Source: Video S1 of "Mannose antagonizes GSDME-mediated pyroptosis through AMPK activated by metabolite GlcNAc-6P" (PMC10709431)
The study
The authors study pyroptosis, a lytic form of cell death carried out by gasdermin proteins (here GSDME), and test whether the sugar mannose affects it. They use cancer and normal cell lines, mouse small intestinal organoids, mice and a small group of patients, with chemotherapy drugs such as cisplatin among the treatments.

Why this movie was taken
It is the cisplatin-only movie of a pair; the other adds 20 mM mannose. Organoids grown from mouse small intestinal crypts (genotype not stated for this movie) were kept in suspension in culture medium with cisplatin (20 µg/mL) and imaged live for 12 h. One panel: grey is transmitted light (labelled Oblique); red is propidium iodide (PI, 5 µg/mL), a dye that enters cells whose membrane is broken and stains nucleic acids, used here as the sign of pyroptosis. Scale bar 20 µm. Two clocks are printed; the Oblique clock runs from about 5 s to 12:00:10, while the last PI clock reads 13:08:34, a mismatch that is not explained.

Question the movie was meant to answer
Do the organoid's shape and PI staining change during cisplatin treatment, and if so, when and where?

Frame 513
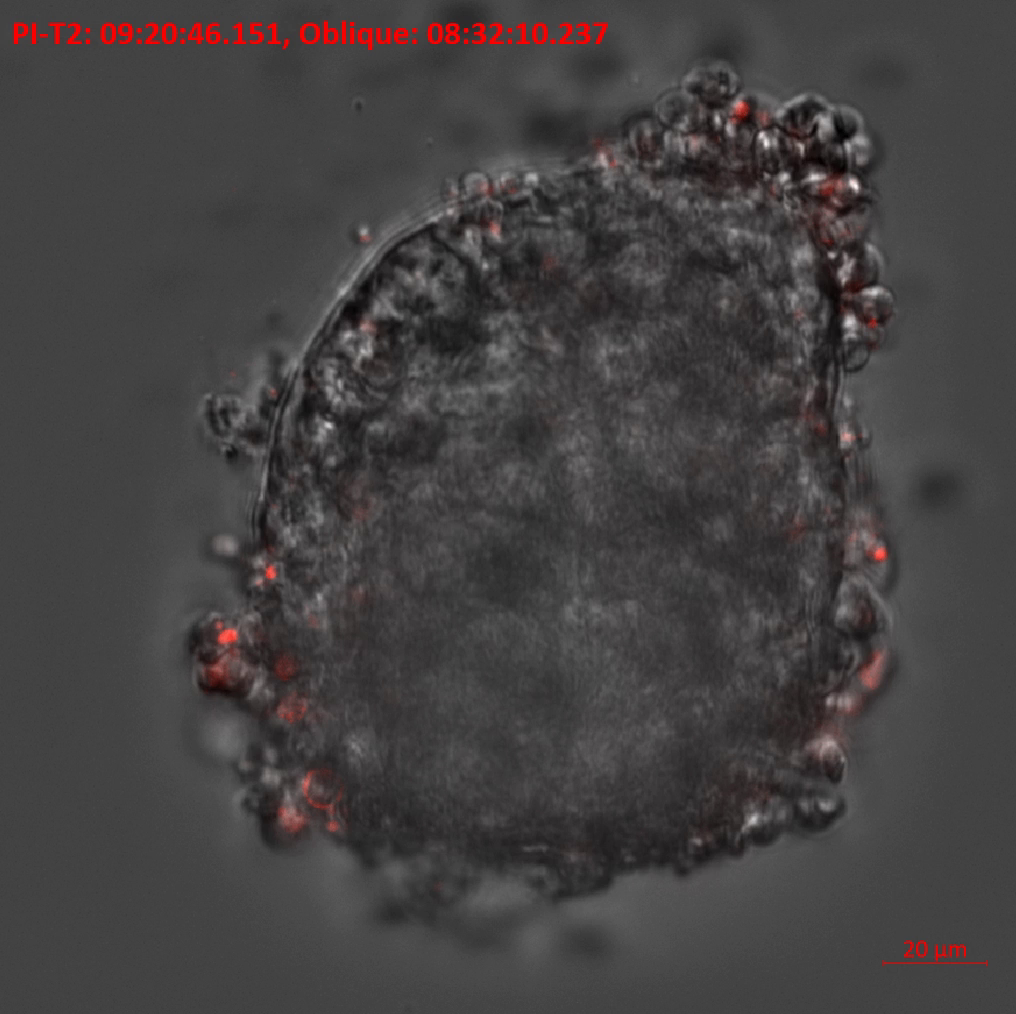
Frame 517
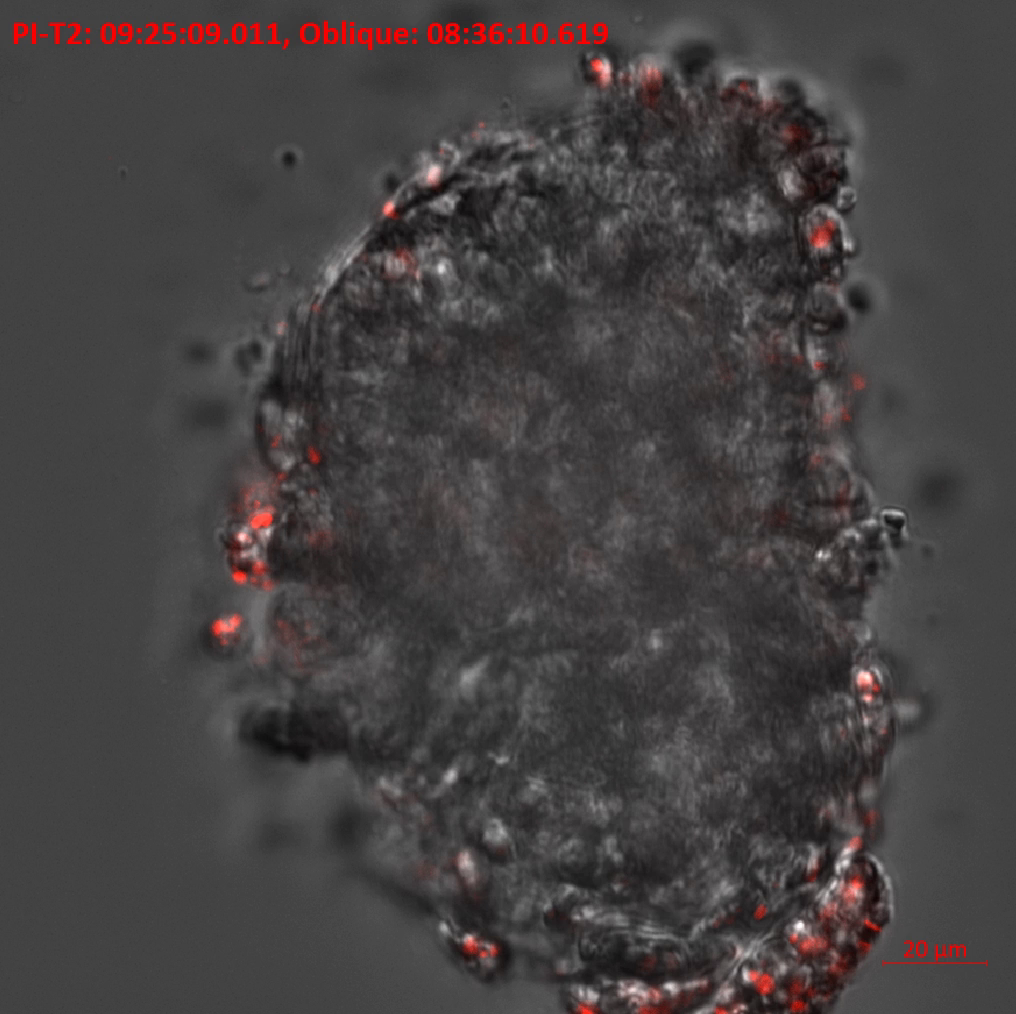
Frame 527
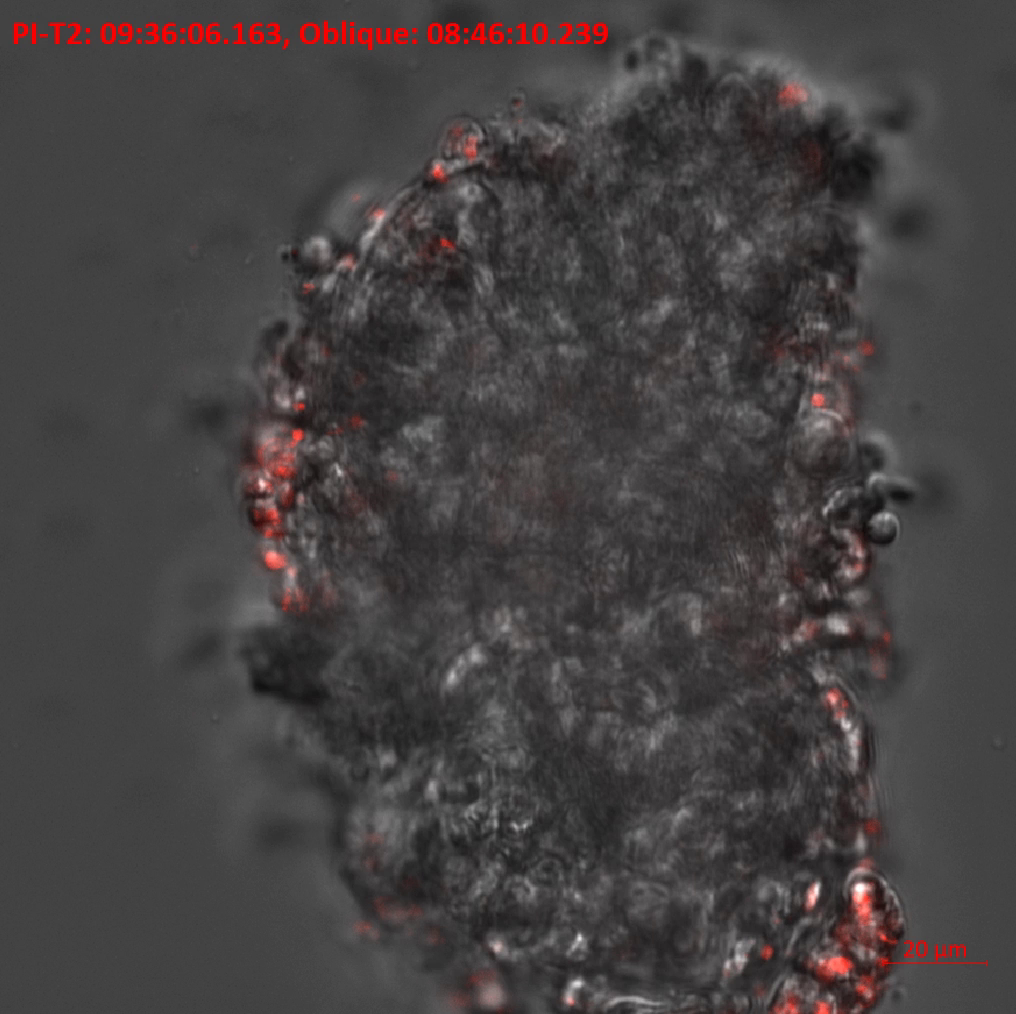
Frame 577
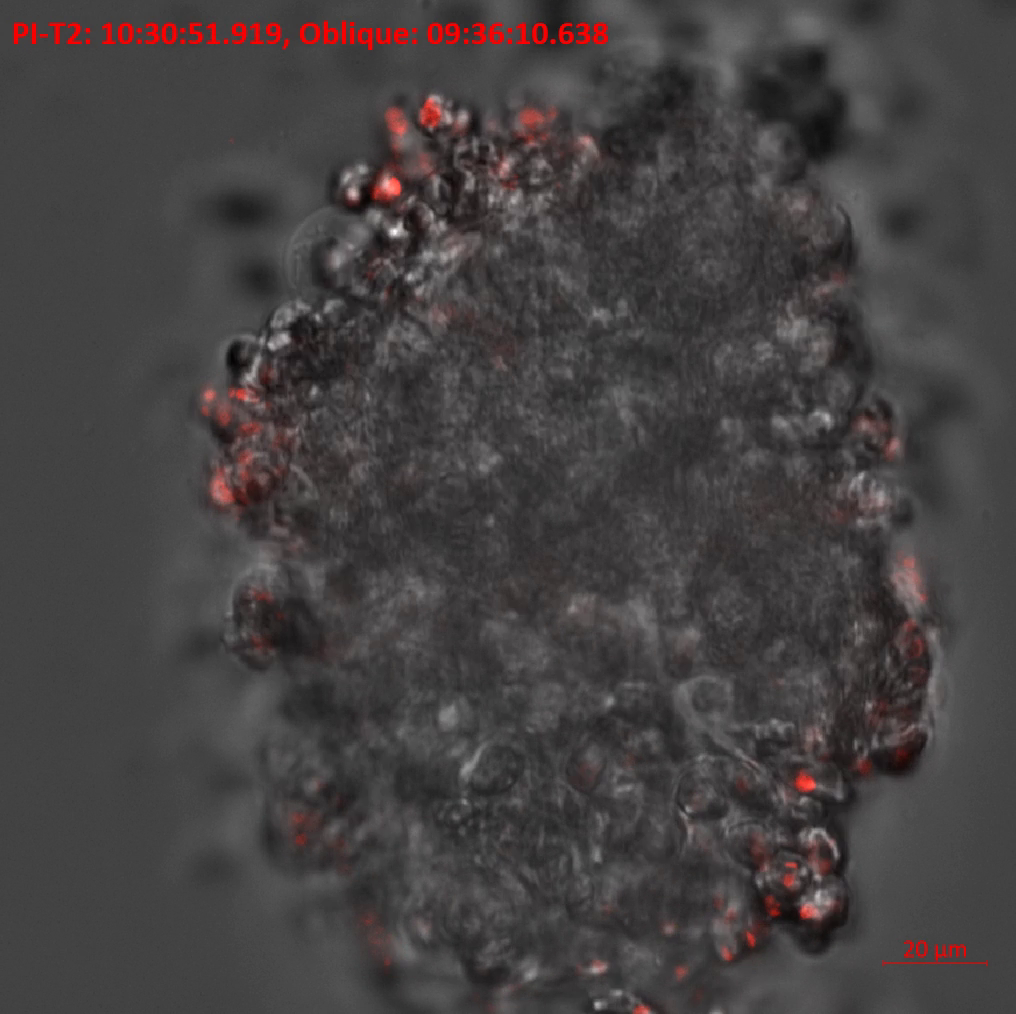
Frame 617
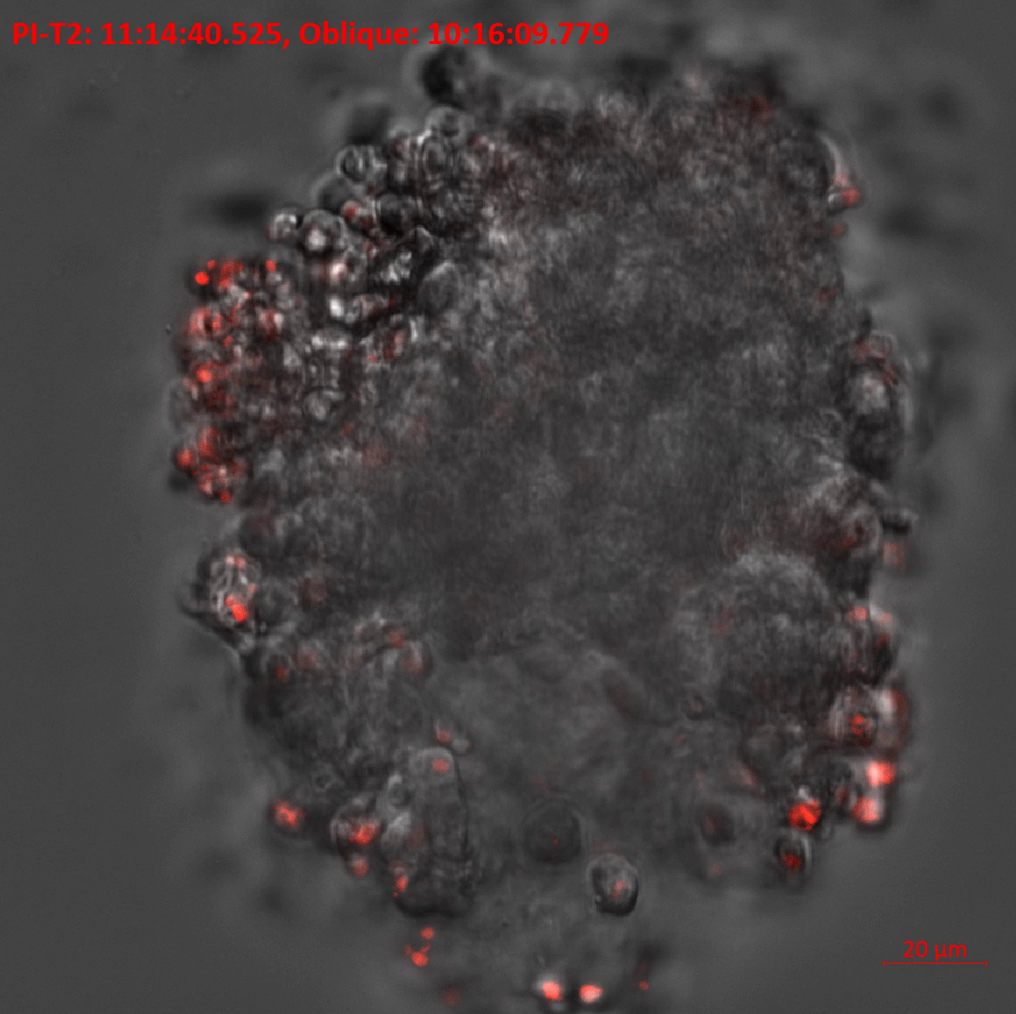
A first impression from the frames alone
A PI-rich crescent and then a second lobe appear at the base within minutes, later giving way to loose cells: rolling, or prolapse of wall or luminal contents?. Seen: between 8 h 32 min and 8 h 34 min a curved band of already PI-marked tissue appears under the body. By 8 h 46 min to 8 h 54 min the outline extends out of the field, with a waist separating an upper body from a disordered lower lobe. From about 9 h 36 min to 10 h 16 min the lobe becomes a sparse area of separate cells. Notes 8 and 9 favoured rolling, because material at other sites shifted at the same time. Inference: a rigid roll explains the sudden appearance and the existing PI, but the waist and later dispersal would also fit a weak spot giving way and releasing dead cells stored in the lumen, or a collapsed bud everting. Rolling and prolapse could also occur together, since a changed mass balance could tip a suspended organoid.

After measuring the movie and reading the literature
Dying gut organoid rolls, then parts at waist
In one cisplatin-treated mouse gut organoid (1 of 2 movies), a red-marked rim and a second lobe appear because the organoid most likely rolls within minutes, after which its lower part moves about 16 µm away from its upper part; the cause was not tested.

The reader asked whether the PI-marked crescent and second lobe came from rolling or prolapse. This is one organoid in one plane. No z-stack or membrane marker exists, so a wall opening and the cause cannot be tested.

Until about 8:10 the organoid shifts nearly as one body (residual 2.0 px). From 8:12 it deforms slightly, about 5 µm between upper and lower right side, while PI-positive cells gather on the lower right rim. Between 8:30 and 8:38 the tissue pattern is lost and recovers: matched blocks fall to 0.19. Such loss was found at 2 of 180 sampled steps in this movie, both here, and at 0 of 166 in the mannose movie. A left PI cluster sweeps up by about 37 µm, top debris blurs, and a layered, already red crescent arrives below. Background specks look unchanged by eye. The best reading is a roll that brings already dead tissue into the section, so the sudden red need not be a wave of new death.

The roll is probably not the whole story. From 8:38 to 8:52 most blocks can be followed again, and the right side parts by about 16 µm, in 7 of 7 steps. Two rigid bodies fit better than one (3.6 vs 8.2 px). In a scan that did not choose the window, this period ranks first of 347, at 91 px against 42 px for the next; the largest of 325 windows in the mannose movie is 11 px.

Several results count against a clean split. The left side parts about half as much and reverses in 2 of 7 steps. A step beats a gradient on the right in 5 of 7 intervals, not all. The upper body also moves in some steps, and non-rigid motion is present before the roll. A one-sided hinge, bending, or depth parallax of a continuing turn all remain possible.

The lobe first has a smooth, layered edge, suggesting wall or folded bud more than spilled contents. Later its area holds separate, often PI-positive cells, partly mixed with drifting debris. No opening is seen.

The paper does not describe this in the passages read. Fig. S6e uses the movie but goes from frame 507 ('554 min') to 657 ('718 min'), skipping the event in a fixed box and using a PI clock that disagrees with the Oblique one. Rotation, collapse and rupture of organoids are known (PMC7903752). What is left is one case, and a caution about reading PI onset and location from this movie.

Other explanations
1. Rigid roll of an elongated or two-lobed organoid, remaining motion being depth parallax (about 0.25). For: loss of pattern in minutes, PI already present, all sites shift; left-right asymmetry. Against: step on the right in 5 of 7 intervals, residual 8.2 vs 3.6 px. Not excluded; needs a z-stack.
2. Prolapse of luminal contents or eversion through a weak spot as the main event (about 0.1). For: slight basal stretch beforehand, waist, loose cells later. Against: pattern lost at top as well as base; layered, smooth-edged crescent. No opening seen, but one plane could miss it.
3. Focus or stage jump, splice (about 0.03). Against: specks alike by eye, clocks continuous, directional change over four intervals. Focus was not measured.
4. Second organoid or debris drifting in (about 0.02). Against: right outline joins the body through the waist from 517. Clumps do drift in later, so some loose cells at 583-631 may not come from the lobe.

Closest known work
Nearest opened: PMC7903752, light-sheet imaging of matrix-held pancreas and bile-duct-cancer organoids: rotation, sudden collapse from inflation, duct rupture, degeneration. Same: rotation and sudden mechanical failure in organoids. Differs: no killing drug, rotation there is of the epithelial layer, no lobe parting. Left as new: one case of a roll followed within minutes by two-part motion in a suspended, dying gut organoid.
PMC10709431 (source, opened): same movie, reports PI+ death, not the motion.
PMC9079111 (opened): mouse gut organoids hold dead cells in the lumen, shielded from PI until the wall leaks; recommends z-stacks. No prolapse.
PMC9005931 (opened by search words): drug-treated colorectal cancer organoids with GSDME cleavage; bubbles in cells and still images; no motion of this kind in the passages read.
PMC9081652, PMC12927536 (abstracts only): reversed polarity; a background possibility for suspended organoids.
No match in 8 searches, which search titles and abstracts only.

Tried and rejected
Texture masks for waist and area: clipped by field edge and scale bar after 513, unstable after 660. Automated background-speck tracking jumped between objects. First whole-movie match script returned nothing, rerun lighter. Identity of the 515 crescent with the PI+ rim of 503-507: plausible, but the rim leaves focus at 511-513. A claim that both sides part alike: rejected, left is weaker and partly reverses. A claim that the upper body stays still throughout: rejected. The 519-533 window was first chosen after seeing the flow; the unselected scan was then run and ranks 517 first. PI area was not used as a death rate, since the roll brings stained tissue into view.

